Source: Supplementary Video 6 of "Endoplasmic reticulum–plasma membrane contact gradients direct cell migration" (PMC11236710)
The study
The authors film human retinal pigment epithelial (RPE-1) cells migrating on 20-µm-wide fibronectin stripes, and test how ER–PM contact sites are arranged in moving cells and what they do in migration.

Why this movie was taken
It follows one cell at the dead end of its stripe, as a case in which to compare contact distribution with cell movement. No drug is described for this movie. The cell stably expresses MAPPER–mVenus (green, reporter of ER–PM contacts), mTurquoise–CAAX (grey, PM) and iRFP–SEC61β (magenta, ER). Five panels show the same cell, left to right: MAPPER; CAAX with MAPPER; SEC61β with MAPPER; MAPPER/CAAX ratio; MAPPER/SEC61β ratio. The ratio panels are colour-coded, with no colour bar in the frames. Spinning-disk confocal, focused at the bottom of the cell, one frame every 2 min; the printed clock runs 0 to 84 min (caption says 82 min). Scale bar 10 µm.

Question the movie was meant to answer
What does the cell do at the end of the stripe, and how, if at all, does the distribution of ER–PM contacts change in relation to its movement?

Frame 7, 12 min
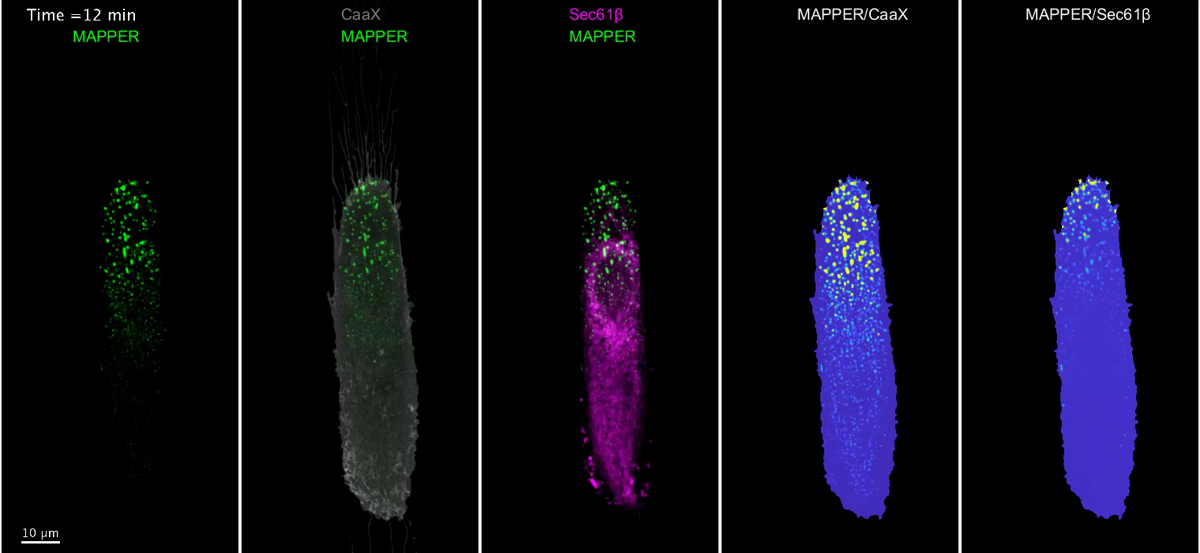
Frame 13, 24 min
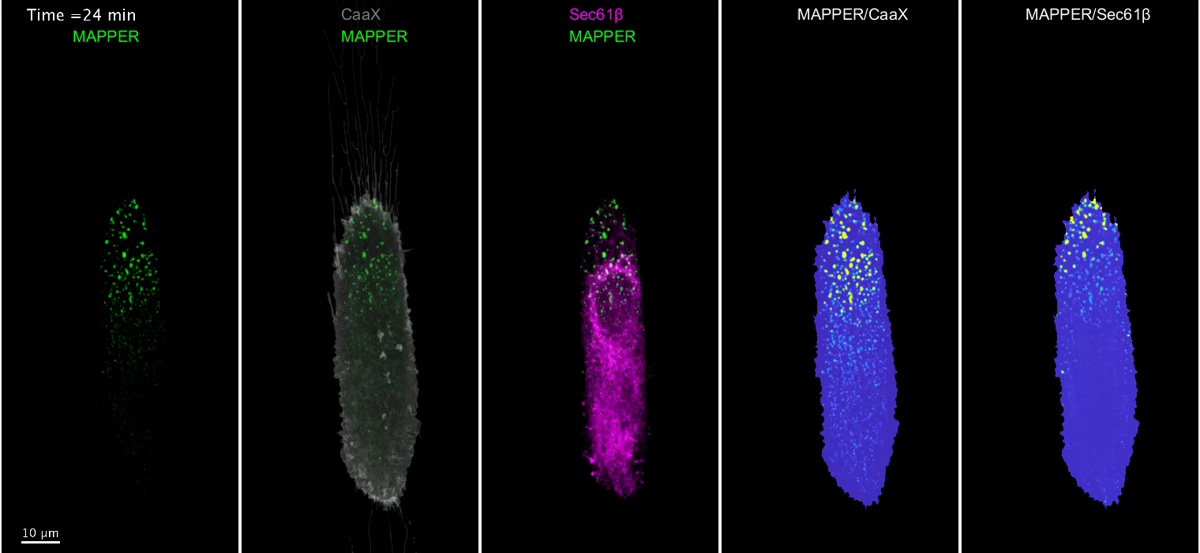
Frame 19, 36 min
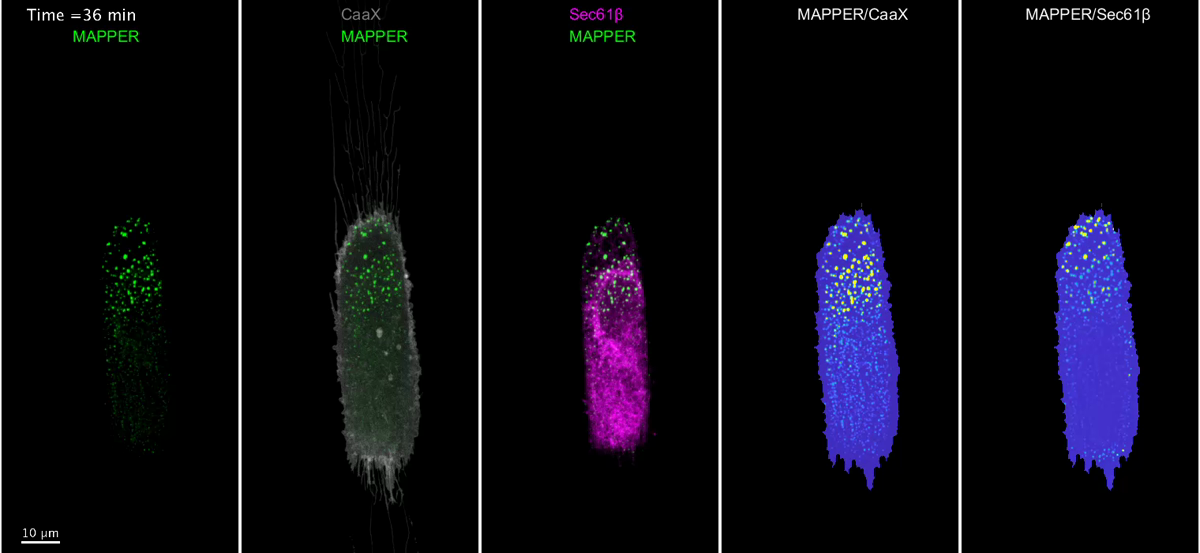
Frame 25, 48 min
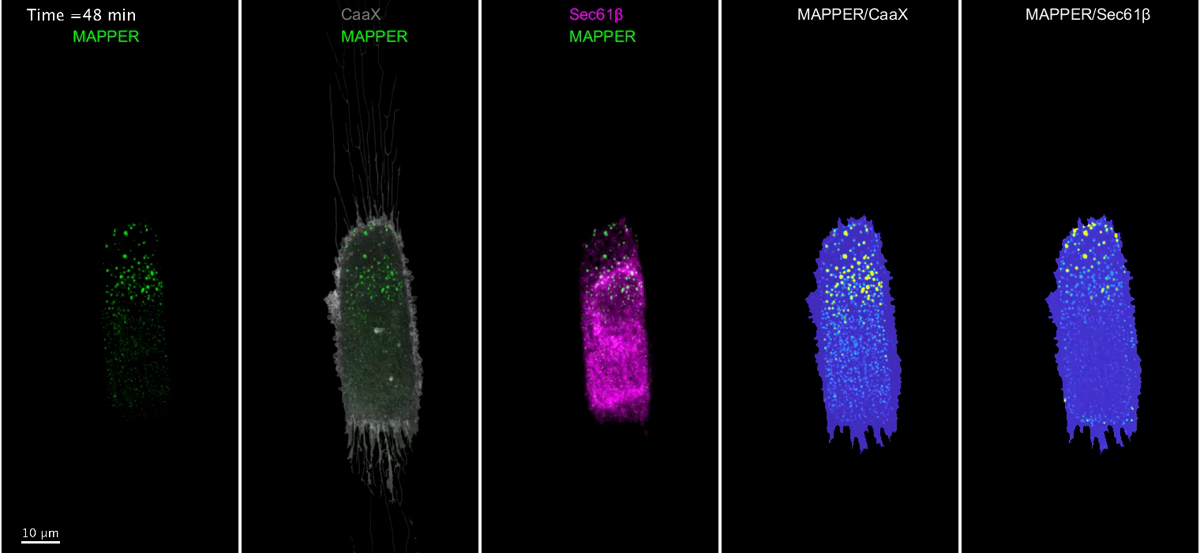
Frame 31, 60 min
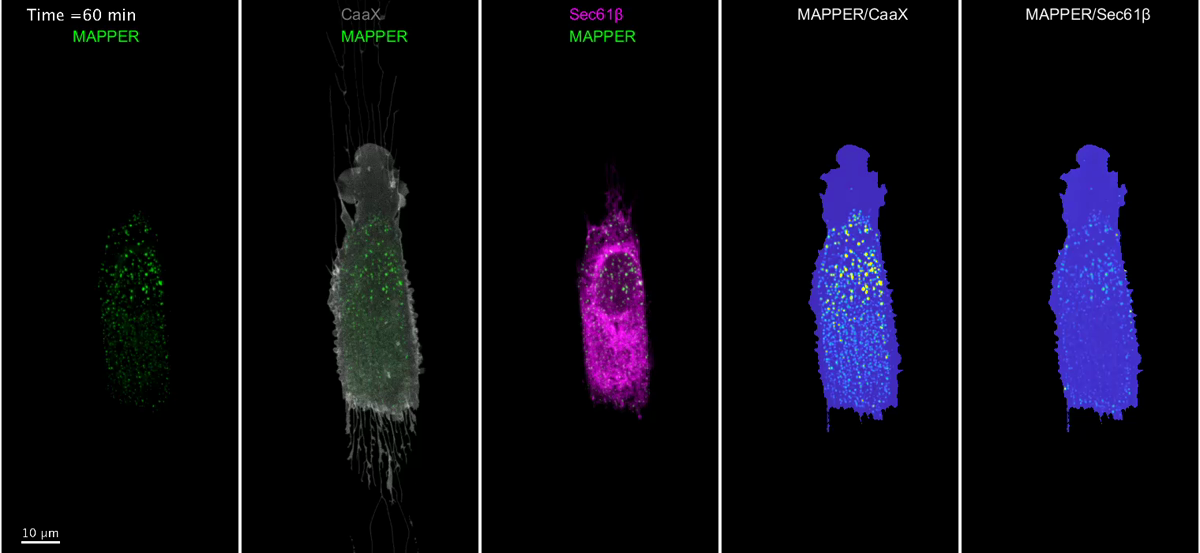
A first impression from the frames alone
The contact gradient decays in place while the cell is stalled, before any sustained protrusion in the new direction. Seen: from 24 to 56 min fine MAPPER puncta strengthen through the old front half while puncta at the old rear become fewer in MAPPER/CAAX. The burst back along the track starts only after 56 min. Inference: the gradient needs continued migration or front signalling to be maintained, and its loss may be a permissive unpolarized state that lets the old rear become a front. The order rules out the fully reversed gradient as the trigger. It does not show that flattening causes the turn.

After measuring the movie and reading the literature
Rear contact pattern fades before the cell turns
In one filmed cell at the end of its track, contacts between its internal membranes and its surface, crowded at the old rear, thinned there while small ones appeared in the old front half before it turned back; the source paper already reports and plots this.

An RPE-1 cell reaches the end of its adhesive stripe, shortens, and at 58 min sends a new protrusion back the way it came. The first reader saw its rear-heavy ER-PM contact gradient fade beforehand. What cannot be tested comes first: no movie here perturbs contacts during such a turn, and this is the only reversing MAPPER cell (1 of 1), so whether fading permits the turn cannot be told.

The fading itself is real. In bands fixed to the substrate, from 24 to 56 min, MAPPER/CAAX falls at the old rear (0.135 to 0.101; peaks 13 to 6), is unchanged in the middle and rises in the old front half (0.059 to 0.086 and 0.071 to 0.104). Subtracting local background leaves the same pattern. Opposite trends in the same frames argue against bleaching or gain. One steadily migrating cell stays steep by the same measure.

Several results weaken the wording. MAPPER/SEC61 hardly flattens until 48 min in the display panel. The cell is not simply stalled: its front retracts about 21 µm. Front retraction, backward drift of the centre and flattening begin together between 12 and 24 min, so order does not identify a cause. A quarter to 40% of the flattening is loss of contact-poor area.

The source paper reports this for the same cell: reorganization during the pause before the turn, with rear density falling in place owing to contraction. Fig. 4f plots it, and Extended Data Fig. 5e averages 53 cells. The nearest outside paper, PMC3632088, describes junctions dissolving as the tail withdraws; depolarisation and compaction at microlane ends is also known.

For the permissive idea: light-forced front contacts reverse cells. Against it: PI3K-inhibited cells flatten to at most about 0.8 (n = 7) and resume in the same direction, so flattening is not sufficient. A shared consequence of front collapse is simpler (inference).

One small detail is left. The paper bins gradients over the whole-cell mask. When the new protrusion is excluded, none of 15 versions (five rear limits, three signals) has reversed at 60 min; MAPPER/CAAX crosses at 80-84 min, MAPPER/SEC61 at 70-72, raw MAPPER never. The sign change at the turn in this cell is thus largely an outline effect. Its size depends on the footprint, and old-rear recovery is absent in MAPPER/SEC61. It is one cell in a display-processed movie, and the paper's slow, stationary contacts partly imply it. Overall: confirmed and already published.

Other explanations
(a) Geometry alone: about 25-40% of the flattening; rejected as sole cause by fixed bands. 5%.
(b) Bleaching, gain, focus or haze: raw MAPPER flickers and front haze rises, which counts for it; opposite trends at the two ends in the same frames and puncta counts count against. 15% as main cause.
(c) Lost gradient permits or triggers the turn. For: light-forced front contacts reverse cells more often than controls, n = 39 and 29. Against: under a PI3K inhibitor the ratio rose to about 0.8 at most (n = 7 cells), without reversal; in Extended Data Fig. 1i nearly all inhibitor-stalled cells kept their direction. Flattening is not sufficient, though PI3K inhibition also blocks protrusion, so this is not a clean refutation. Order is no help: retraction and flattening start together within my time resolution. 25%.
(d) Flattening and turn are both consequences of front collapse: fits all data here, equally untested. 55%.

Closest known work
PMC11236710 (source; opened): same cell, same flattening, plotted. Nearest outside paper: PMC3632088 (opened, passages): ER-PM junctions slide and dissolve as the tail withdraws and form near the leading edge of migrating cancer cells; same = contact loss at a rear; differs = STIM1 puncta, ordinary tail retraction, no reversal. PMC7153896 (opened, passages): cells at microlane ends compact, depolarise and repolarise the other way; no contacts imaged. PMC8595366 (opened, passages): weakly polarised neutrophils reverse, strong rears are refractory; Cdc42/myosin, light-driven. PMC10917420 (opened, passages): ventral MAPPER foci nearly immobile at the front. Left as new: only the fixed-footprint detail in the novel case.

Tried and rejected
Half-cell occupancy in cell coordinates hid the rear loss (back half stays about 14-18% because the halves move), so fixed bands were used. Punctum survival by tracking failed: saturated plateaus break tracks, and none of 16 linked from 24 to 56 min although large puncta visibly persist; only drift is used, cautiously. My earlier statement that front retraction clearly precedes flattening is withdrawn: both start at about 12-24 min. Videos 3, 4 (light-driven reversal, no MAPPER) and 5 were viewed but not measured.

